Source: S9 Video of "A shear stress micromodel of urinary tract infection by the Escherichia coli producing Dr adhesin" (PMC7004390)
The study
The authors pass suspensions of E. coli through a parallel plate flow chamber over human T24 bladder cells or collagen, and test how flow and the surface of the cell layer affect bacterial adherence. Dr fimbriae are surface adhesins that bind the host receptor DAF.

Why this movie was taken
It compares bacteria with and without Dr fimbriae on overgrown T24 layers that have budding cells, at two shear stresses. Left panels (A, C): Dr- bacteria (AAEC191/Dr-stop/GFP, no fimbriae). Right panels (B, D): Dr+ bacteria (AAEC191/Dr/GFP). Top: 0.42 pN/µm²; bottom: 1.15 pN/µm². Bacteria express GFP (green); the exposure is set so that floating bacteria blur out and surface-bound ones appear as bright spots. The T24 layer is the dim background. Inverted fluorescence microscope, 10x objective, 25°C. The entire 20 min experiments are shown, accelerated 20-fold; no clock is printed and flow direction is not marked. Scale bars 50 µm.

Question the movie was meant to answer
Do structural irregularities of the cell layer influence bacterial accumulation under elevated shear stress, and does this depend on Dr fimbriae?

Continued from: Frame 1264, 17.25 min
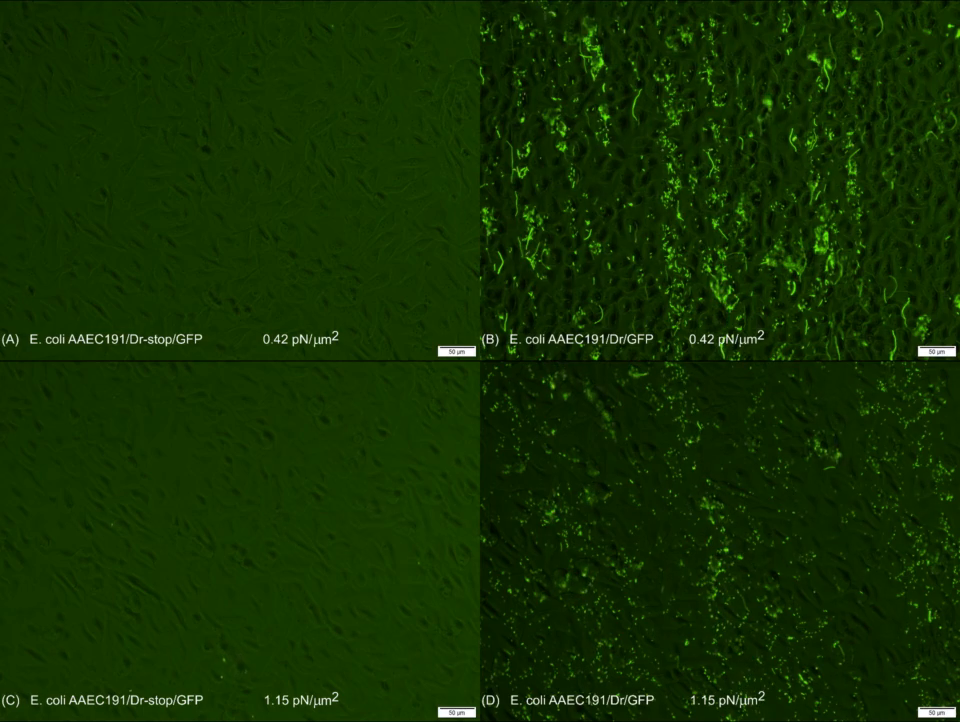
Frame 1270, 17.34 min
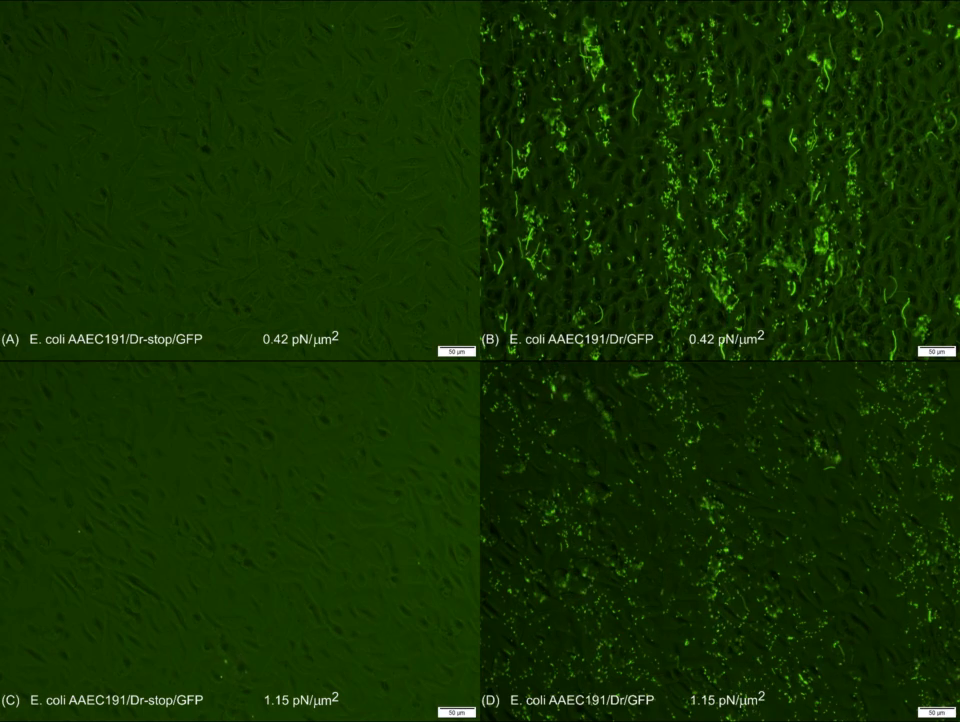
Dr+ bacteria stay where they are at both shears over these 5 s. The low-shear rows, clumps and filaments and the high-shear trails keep their pattern, and no large carrier crosses the T24 layer; only the small dim carrier beside the coated group inches on. This shows that fimbriae-DAF anchoring outlasts a few seconds of drag; it is too short to reveal new accumulation or slow bond loss.

The fimbria-less population still turns over. At high shear, one isolated Dr- bacterium disappears from the T24 layer within about 2 s, and another spot appears roughly 40 µm away, mostly across the flow axis. Drag would not easily carry one cell sideways like that, so this is more likely one detachment and one separate brief arrival than a rolling bacterium. The bacterium left from the earlier small Dr- group persists. At low shear the single Dr- spot that arrived just before stays in place over these 5 s. Contact therefore still occurs without fimbriae, but it rarely lasts.

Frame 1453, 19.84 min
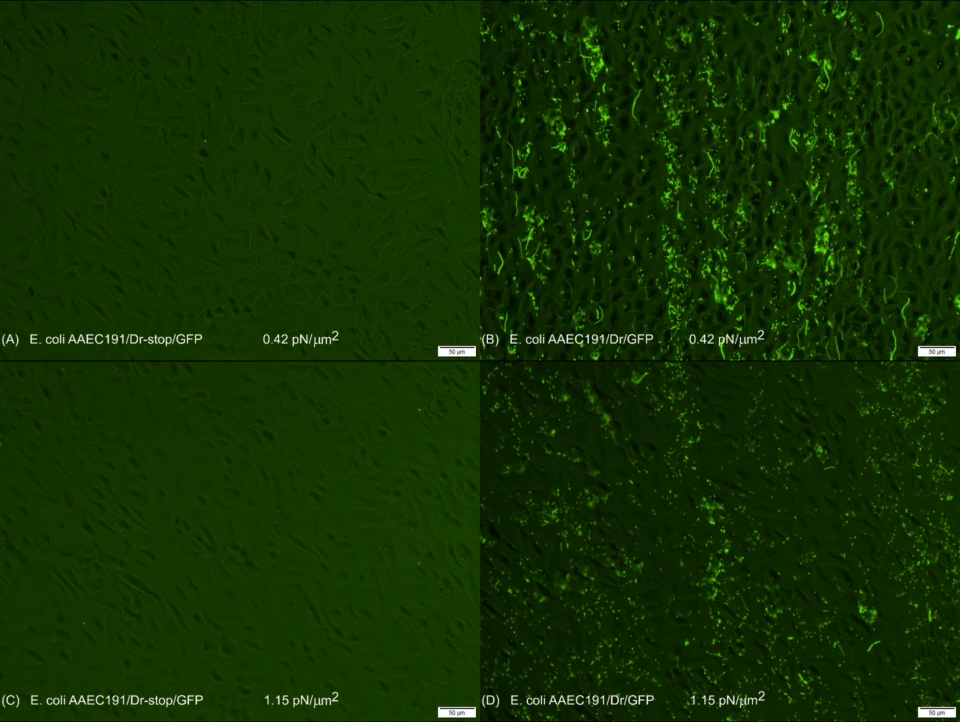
Dr+ carriers at high shear are still moving as the experiment ends, and their fates diverge. The dim body that passed the coated group rolls about 200 µm downstream, slowing from about 2 µm/s to 1 µm/s or less, as if fimbriae-DAF bonds were re-forming faster than they failed or T24 relief were obstructing it. It brightens as it turns, showing a coated rim. A long filament slides off its front at about 19.1 min, anchors some 40 µm ahead on the T24 layer and later pivots across the flow as the carrier approaches, so this bacterium is delivered by the carrier rather than towed by it. A smaller upstream body slips past a coated resident T24 cell, accelerates to about 15 µm/s and is gone within 10 s, probably torn free. Older trails largely hold.

At low shear, a Dr+ clump creeps roughly 15-20 µm and then settles between rows; accumulation has nearly levelled off.

The remaining Dr- group at high shear is gone, replaced only by scattered faint spots, and low shear shows about one. Lasting accumulation thus depended on fimbriae here, with raised cells probably helping to slow and position carriers. The poorly matched layers prevent a clean test of relief itself.

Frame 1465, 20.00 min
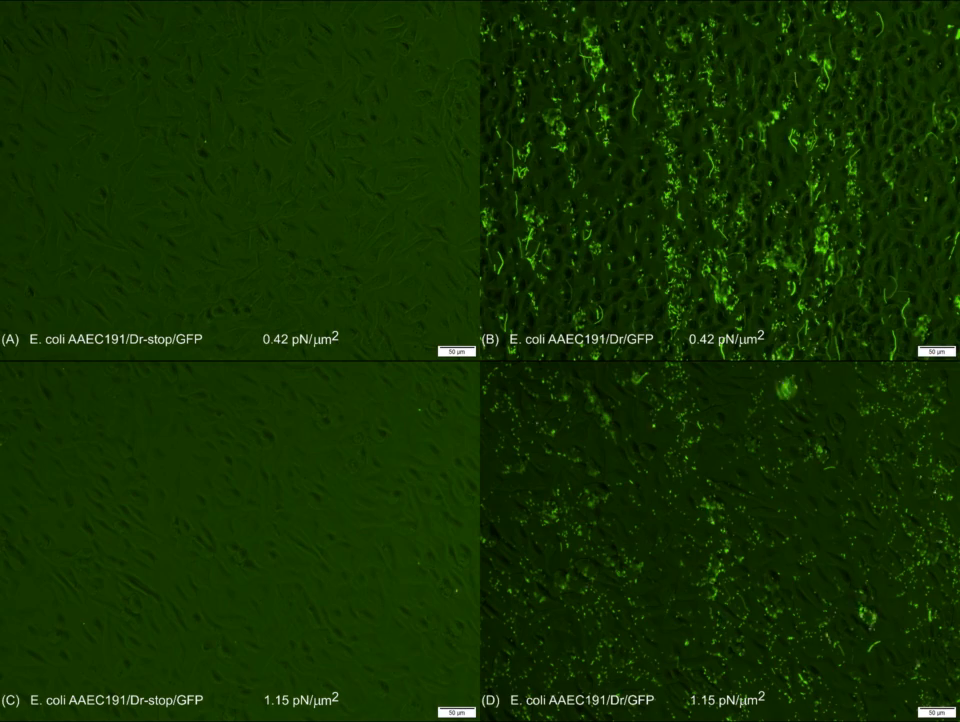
At high shear, Dr+ bacteria are still being delivered by carriers in the last seconds. A patchily bright body about 25-30 µm across enters upstream at about 19.95 min and moves some 25 µm in roughly 2.5 s, near 10 µm/s. This is faster than most earlier carriers but still far below the fluid speed expected at its height, so it is probably braked by fimbriae-DAF bonds or by contact with T24 cells. Its size and mottled surface fit a detached T24 cell coated with bacteria, like those seen leaving the layer earlier. Another carrier creeps less than 10 µm, and the filament it shed stays anchored just downstream, bent across the flow, so that deposit is holding on its own.

The anchored Dr+ rows, clumps and trails hold at both shears. Dr- shows one persistent spot at low shear, beside a raised T24 pair, and at high shear a new isolated spot while another fades. At the end, lasting accumulation remains confined to fimbriated bacteria, although cell-layer relief is still not cleanly isolated as a cause.

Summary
E. coli stays on the T24 layer only if its attachment outlasts drag, and here lasting attachment required Dr fimbriae, presumably through many bonds to DAF; with anti-DAF antibody, few Dr+ bacteria stayed bound (the study's S2 Video). In the first 20 s, loosely settled bacteria, mostly Dr-, were swept away. From about 1 min, Dr+ bacteria accumulated at both shears.

At 0.42 pN/µm², they formed flow-aligned rows by 4.8 min. These gained filaments and clumps and thickened in place, covering about a quarter more area after 12 min and levelling off only near 18 min.

At 1.15 pN/µm², budding T24 cells became coated and some let go, joining coated bodies from upstream. From about 1 min to the end they rolled across, mostly at 1-8 µm/s, with stops and brief runs above 10 µm/s. They left dotted trails that held. Bound bacteria rose until about 12 min, then only slowly, as fewer carriers were present.

Dr- bacteria arrived as isolated spots or a small group at one budding cell (12-17 min). They never accumulated.

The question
Yes for fimbriae: at 4.80, 11.93, 17.25 and 20.00 min, both Dr+ layers carry many bacteria and both Dr- layers are nearly bare.

Probably yes for irregularities. At high shear, raised T24 cells are coated early (1.4-2.2 min), detach (about 5.3 min) and seed the layer. On the study's standard T24 layers (S1 Video), Dr+ bacteria at the same shear end with roughly thirty times fewer detected spots, though bacterial dose and exposure may not match. Without fimbriae, relief held at most a few bacteria, at a budding cell near 14 min.

The test is still not clean: height and local flow were not measured, and the layers differ visibly at 0.00 min, so the shear comparison is weak. Fimbriae are not the only possible brake, since a bare T24 pair crept about 110 µm on the Dr- layer at low shear by 7.6 min.

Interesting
1. Shed T24 cells seed the layer at high shear, so exfoliation, usually a defence, might spread infection downstream. Detachment and trails are clear; whether bacteria cause the detachment is not. Compare bud loss with and without Dr+ bacteria, then block DAF or add chloramphenicol, which inhibits the Dr haemagglutinin but not other Dr-family adhesins (PMC2685729).

2. Long Dr+ filaments anchor mainly at low shear. Length could add bonds, but a Dr- filament stayed only about 10 s at high shear (13.7-13.9 min), so length without fimbriae did not hold it. One filament is a weak test. Count filaments in the inflow and compare their detachment with that of short cells as shear rises stepwise.

3. Low-shear rows persist and thicken in fixed lanes. They may be wakes of raised cells, as around the budding cell in S10 Video, or early bacteria may catch later ones, or DAF may be uneven. Map DAF and surface height beforehand, then add differently labelled Dr+ bacteria after the rows form.

